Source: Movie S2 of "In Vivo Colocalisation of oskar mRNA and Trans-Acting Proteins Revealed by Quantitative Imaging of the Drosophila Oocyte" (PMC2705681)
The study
The authors inject fluorescent probes into living Drosophila egg chambers, film native oskar mRNA by fast spinning-disk confocal microscopy, track its particles, and test what proteins such as Staufen and Hrp48 do in its transport. oskar mRNA is made in the nurse cells, which connect to the oocyte through ring canals.

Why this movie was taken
It is part of the basic description of oskar mRNA behaviour, in a stage 9 egg chamber with no mutation mentioned. A cocktail of molecular beacons (Cy5-labelled according to the related figure), which are quenched until they bind oskar mRNA, was injected on the nurse cell side. Single greyscale panel: brighter means more probe signal, though some background from unbound probe is possible. Posterior is to the right. A clock in seconds is at top right; the last frame reads 2100 sec. A title overlay covers the opening, and arrowheads were added by the authors. No scale bar is visible in the frames supplied; the frame interval is not stated.

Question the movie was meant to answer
How does oskar mRNA signal move and distribute in the egg chamber over time?

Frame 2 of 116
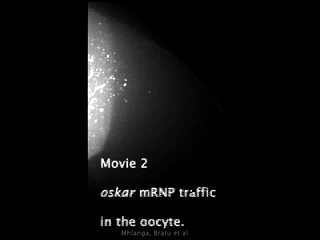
Nurse cells make oskar mRNA for the oocyte and pass it through ring canals, the cytoplasmic bridges joining these sister germline cells. In this stage 9 egg chamber, the beacons have lit up oskar mRNA mainly on the nurse cell side, where they were injected: dense bright particles sit in a hazy cytoplasm that ends at a curved border, probably the nurse cell-oocyte boundary. The particles are probably mRNPs, many transcripts packaged with proteins, while the haze may include unbound probe.

From other work, dynein carries oskar into the oocyte, and kinesin-1 then moves it along a weakly polarised microtubule network toward the posterior pole. Anchored and translated there, oskar directs assembly of the germ plasm, which specifies the germ cells and the embryo's abdomen. The movie asks how native particles travel and spread along this route.

At this moment delivery seems to be just beginning. A few particles lie just beyond the border midway along it, perhaps near a ring canal out of view, and one lies deeper in the oocyte. The rest of the oocyte is nearly dark, and no posterior crescent is visible; oskar already there could simply not have met the probe yet. One frame cannot show direction or speed.

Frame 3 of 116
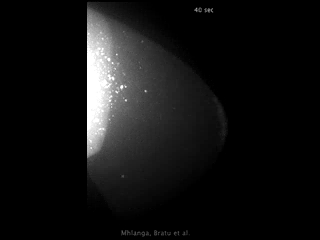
The oocyte now shows oskar signal at both ends of its route: mRNPs gather just inside the nurse cell border, and a faint crescent lines the posterior pole at 40 seconds, about a sixth brighter than the cytoplasm beside it. No crescent could be seen at the start, when the title fade still dimmed the image, so its appearance need not mean that RNA has just arrived. It probably marks oskar anchored earlier in stage 9 and now reached by free beacon, although newly delivered transcripts, unbound probe or autofluorescence could contribute.

Between the two ends, small particles are scattered sparsely through the cytoplasm, with no continuous stream to the posterior. The bright mRNP deeper in the oocyte and the group beside the border have kept nearly the same spacing and, if anything, sit slightly closer to the nurse cells, so they made no posterior progress. In other studies, only about 13% of oskar particles make directed runs in any 5 seconds, while most drift slowly with the cytoplasm (PMC2585615). The brighter nurse cell haze cannot be read as more oskar, since the fading title changed overall brightness.

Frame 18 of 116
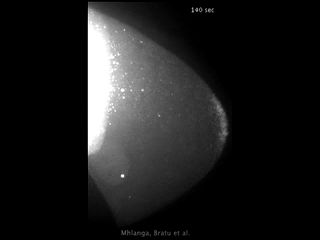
The oocyte is showing more of its oskar at both ends, though no particle is seen crossing it. Between 40 and 140 seconds the posterior crescent becomes brighter and grainier at an almost constant rate, going from about 1.2 to 1.65 times the brightness of the cytoplasm beside it, while more small mRNPs become visible in the anterior cytoplasm. The large mRNP near the border barely moved, and the one ahead of it slipped slightly toward the nurse cells, so the two drew closer together. The crescent's gain is therefore more likely free beacon diffusing in and binding oskar already anchored there than a wave of new arrivals, although fast or faint particles could have been missed. The general brightening of the cytoplasm fits spreading probe or a brighter display, so the extra mRNPs may be newly labelled rather than newly delivered.

The oocyte nucleus, labelled by the authors, now appears as a pale round area containing a spot that has brightened strongly without moving. This is probably beacon collecting on a nuclear structure, since injected oligonucleotides often enter nuclei, rather than a travelling mRNP.

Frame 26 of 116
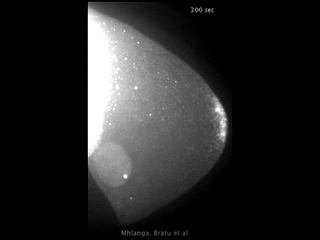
The oocyte's posterior oskar crescent continues to light up, while the largest mRNPs are carried the wrong way. From 140 to 300 seconds the crescent becomes brighter and breaks into intense clumps, yet the two large anterior mRNPs and a smaller one in mid-oocyte creep toward the nurse cells, by roughly 5 to 7% of the oocyte's length. Their shared slow motion suggests gentle cytoplasmic flow, known at this stage from other work (PMC2585615), more than separate motor runs. Near the nucleus, the nuclear spot and a small particle shift slightly posteriorly, so the flow may circulate, though slight tissue movement is possible.

The nucleus brightens, but stays about one and a half times as bright as the cytoplasm beside it, so the two rise together. That probably reports beacon spreading through the oocyte and equilibrating into the nucleus, although a brighter display could contribute. The crescent does more than follow: it climbs from about 1.65 to 2.2 times its neighbouring cytoplasm, as expected if beacon is bound there or new oskar is being trapped. Many faint mRNPs appear in the posterior half and cannot be followed across 20-second gaps. None is seen docking at the pole.

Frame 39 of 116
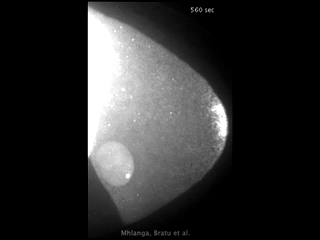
The oocyte keeps building oskar signal at the posterior pole while mRNPs in its centre still travel away from it. Between 300 and 560 seconds the crescent's clumps merge into a band, about half of it saturated, with short tufts reaching inward. Its unsaturated parts outpace the cytoplasm beside them only until about 400 seconds, then rise in step with it. That fits free beacon having reached most of the anchored RNA, with further brightening shared by the whole oocyte, nucleus included; saturation hides any gain in the core. The tufts could be RNA held beneath the cortex, but their structure is unknown.

The largest mRNP further from the border drifts toward the nurse cells by about a tenth of the oocyte's length until about 440 seconds, then largely stalls. A smaller mid-oocyte mRNP covers a similar distance in the same direction by 560 seconds, and another behind it drifts more slowly. Such particles look unlikely to supply the crescent; fast or faint ones could, but none is seen docking.

The nucleus, a nearby particle and the oocyte's adjacent anterior corner shift posteriorly together, so tissue movement now partly explains what I suggested might be circulating flow.

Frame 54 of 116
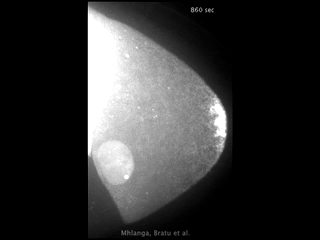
The oocyte's cytoplasm seems to be circulating slowly while oskar at the posterior pole stays put. Between 560 and 860 seconds, mRNPs in mid-oocyte drift toward the nurse cells, a small particle beyond the nucleus creeps posteriorly near the oocyte's side, and one near the opposite anterior side moves inward and slightly posteriorly. Below it, a larger mRNP emerges from the bright border haze and also advances posteriorly. The nucleus barely moves and the neighbouring corner shifts less than the particle beside it, so tissue movement alone no longer explains these paths, and circulating flow regains support. In other work, kinesin-1 drives a slow seething of stage 9 cytoplasm at up to about 0.1 µm/s (PMC2585615); if this oocyte is about 80 µm long, as in that study, the central drift here is slower still. Flow could mix oskar, although simulations give it no major role in localization (PMC4580948), and separate motor runs cannot be excluded.

The crescent thickens modestly into a lobed, saturated mass without spreading along the cortex, which fits local anchoring. Because the cytoplasm and nucleus also brighten, free beacon probably still contributes, and no visible mRNP is seen docking. The earlier largest mRNP is lost near the brightening border, perhaps by leaving focus.

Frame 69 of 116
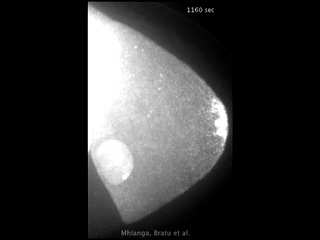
The oocyte continues to circulate its contents slowly, while its posterior oskar store changes little. Between 860 and 1160 seconds, a single mRNP and a close pair in mid-oocyte drift toward the nurse cells; the single one moves mainly after 1000 seconds, and the pair changes spacing and angle but stays together. Meanwhile the large mRNP on the anterior side away from the nucleus advances posteriorly until about 1060 seconds, then turns outward toward that flank and pauses there, still in focus. A smaller one just ahead of it and another beyond the nucleus also creep posteriorly. With the nucleus nearly still, anterior-directed flow through the centre and posterior-directed flow along the sides explains these paths better than whole-tissue movement.

The crescent keeps its lobes and limits, which fits oskar held at the cortex against this flow, though saturation could hide further gain. Its first steep rise has slowed, as expected if most anchored RNA is now labelled. The nucleus still brightens until its spot barely stands out, so beacon is probably still accumulating there. No mRNP is seen docking.

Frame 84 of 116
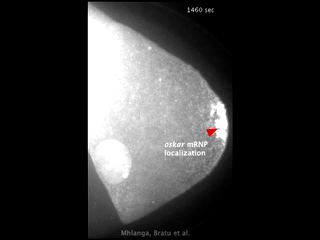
The oocyte keeps its posterior oskar fixed to the cortex even as its outline changes. Between 1160 and 1460 seconds, the flank away from the nucleus bulges slightly into a shoulder well forward of the pole, by about 2% of the oocyte's length. The stretch between shoulder and crescent becomes straighter and meets the pole at a sharper corner, and the nearby end of the crescent shifts a little toward the pole. The opposite flank also swells slightly from about 1340 seconds. The crescent's main lobes persist, though a dark gap opens in them near the sharpened corner. That fits oskar tethered at the cortex, the mass the authors now mark as localized mRNPs. The shape change is probably mechanical, from surrounding follicle cells or slight swelling, but a small shift of the egg chamber through the focal plane could contribute.

Transport is uneven. The large mRNP that had paused at the flank advances posteriorly by nearly a tenth of the oocyte's length, almost all between about 1200 and 1260 seconds, and then slows. Two mid-oocyte mRNPs make almost no progress along the anterior-posterior axis and instead shift slightly away from that flank, while the close pair drifts briefly toward the nurse cells before being lost. The steady central flow I inferred has therefore weakened, or is local. No mRNP is seen docking, and saturation still hides any gain in the crescent.

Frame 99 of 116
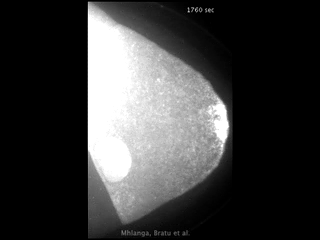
The oocyte keeps its oskar concentrated at the posterior pole while probe signal elsewhere rises only modestly. Between 1460 and 1760 seconds the cytoplasm becomes brighter and grainier, the haze at the nurse cell border reaches further in, and the nucleus saturates until the bright particle at its rim is hidden. Much of this rise recovers from a brief dimming of the whole field just before 1460 seconds, so a change in focus or illumination explains part of it and slower beacon spread the rest, better than a surge of oskar. Some of the new grain may be small labelled mRNPs.

A mid-oocyte mRNP edges posteriorly until about 1600 seconds, then drifts back, ending almost where it began. That fits weak, changeable flow, with slight deformation or short motor runs as alternatives. The mRNP along the flank away from the nucleus shifts inward and slightly posteriorly, then fades from view.

The crescent retains its lobed form as its inner fringe becomes more granular, perhaps from extra labelling or RNA collecting beneath the cortex. The nearby flank keeps its straight stretch and corner, while the flank on the nucleus side pushes out into a low step until about 1640 seconds and then partly smooths. No docking is visible.

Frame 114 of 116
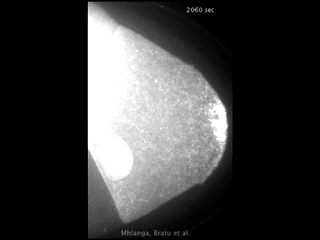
The oocyte holds its oskar cap in place while its surface is reshaped again. Between 1760 and 2060 seconds, the flank away from the nucleus fills out beside the crescent and gains a shoulder further forward. The opposite flank dips very slightly near the pole around 1900 seconds and recovers, while further forward it pushes out again into an angular step. Outward changes on both sides do not look like steady fluid loss; local pressure from follicle cells or slight swelling fits better, but the surrounding tissue is not resolved. The crescent keeps its lobes and limits, which again fits cortical anchoring.

The bright mid-oocyte mRNP only creeps toward the nurse cells, so central flow is very weak here, or the particle is held. Fine grains and a few short streaks could be moving mRNPs or RNA along cytoskeletal tracks, but cannot be followed.

The cytoplasm and the saturated nurse cell haze dim together around 1900 seconds and then return close to their earlier level, with a border notch becoming visible. Probe spread may be levelling off, although the shared dip points to focus or illumination. No docking is visible, so the movie shows stable localization more clearly than delivery.

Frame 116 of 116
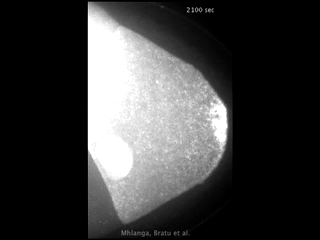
The oocyte ends the movie with oskar still held at its posterior pole while its surface keeps shifting. Over these last 40 seconds, the flank away from the nucleus straightens and meets the pole at a sharper corner, and the step on the opposite flank softens. The crescent keeps its lobes and even the small dark gaps inside it, which fits RNA fixed to the cortex, although saturation hides any exchange or gain.

The bright mid-oocyte mRNP barely moves until 2080 seconds, then slips slightly toward the posterior and dims. So small a step could be weak flow, deformation or a focus change, and cannot be called a motor run. The short streaks near the anterior corner on the nucleus side are gone by 2080 seconds, so they were probably transient or left focus rather than marking stable tracks.

Over 35 minutes, the movie shows oskar concentrated and retained at the pole. How much of the crescent's rise was new delivery, rather than beacon reaching RNA already there, remains unresolved.

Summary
Nurse cells make oskar mRNA and pass it through ring canals into the oocyte. Other work shows dynein bringing it in, then kinesin-1 moving it over weakly polarised microtubules to the posterior pole, where it is anchored and translated. Here, beacon-labelled mRNPs begin mostly on the nurse cell side, but a faint posterior crescent is already present at 40 seconds. It brightens steadily and outpaces the neighbouring cytoplasm until about 400 seconds. By 560 seconds about half of it is saturated; it then thickens modestly and keeps its main lobes and limits until 2100 seconds.

mRNPs in mid-oocyte drift toward the nurse cells between 140 and 1160 seconds, while some near the sides go the other way. One large mRNP leaves the border haze, turns to the flank away from the nucleus and advances about a quarter of the oocyte's length between 660 and 1660 seconds, before fading short of the pole. This fits weak, changeable circulation. The cytoplasm and nucleus brighten together until about 1340 seconds, then fluctuate, so spreading beacon probably contributes heavily to the signal rise. From about 1160 seconds both flanks bulge slightly, yet the cap stays at the pole, as expected for oskar tethered to the cortex.

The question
The movie answers this partly. Distribution is clear: oskar signal concentrates at the posterior pole and stays there, as frames 26, 54, 99 and 116 show, while fine grains fill the cytoplasm. Movement is less clear. Followable mRNPs drift slowly in mixed directions (frames 26 to 94), and none is seen crossing the whole oocyte or docking at the pole. In other work, oskar particles make brief runs at up to about 1 µm/s, with only a slight posterior bias (PMC2585615); 20-second spacing would miss these. The crescent's rise (frames 3 to 31) may combine new delivery with beacon reaching RNA already anchored, and later saturation hides further gain. Stable localization is therefore better supported than the route or rate of delivery.

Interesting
First, mid-oocyte mRNPs drift toward the nurse cells while some near the sides move posteriorly, with the nucleus nearly still (560 to 1160 seconds). In the authors' Movie S4, arrows mark mRNP traffic toward the posterior near both sides of another oocyte. Slow streaming may carry large mRNPs; I am fairly sure of the drift, less of its cause. Tracking inert beads alongside oskar, with and without kinesin-1, would separate flow from motor runs.

Second, the nucleus is brighter than the cytoplasm beside it, and a spot at its rim brightens early. Beacon retention is likely, since in Movie S1 a nurse cell nucleus also fills with probe, but the spot could be a nuclear body that binds probe or RNA; its identity is a guess. Control beacons, oskar RNA-null oocytes and nuclear body markers would test this.

Third, small dark gaps persist inside the lobed crescent (2060 to 2100 seconds). They could be vesicles or yolk excluding oskar; elsewhere, Oskar protein promotes endocytosis at this pole (PMC8064586). The gaps are visible, but this explanation is speculative. Unsaturated imaging with an endosome marker such as Rab5 or Rab7 would test it.

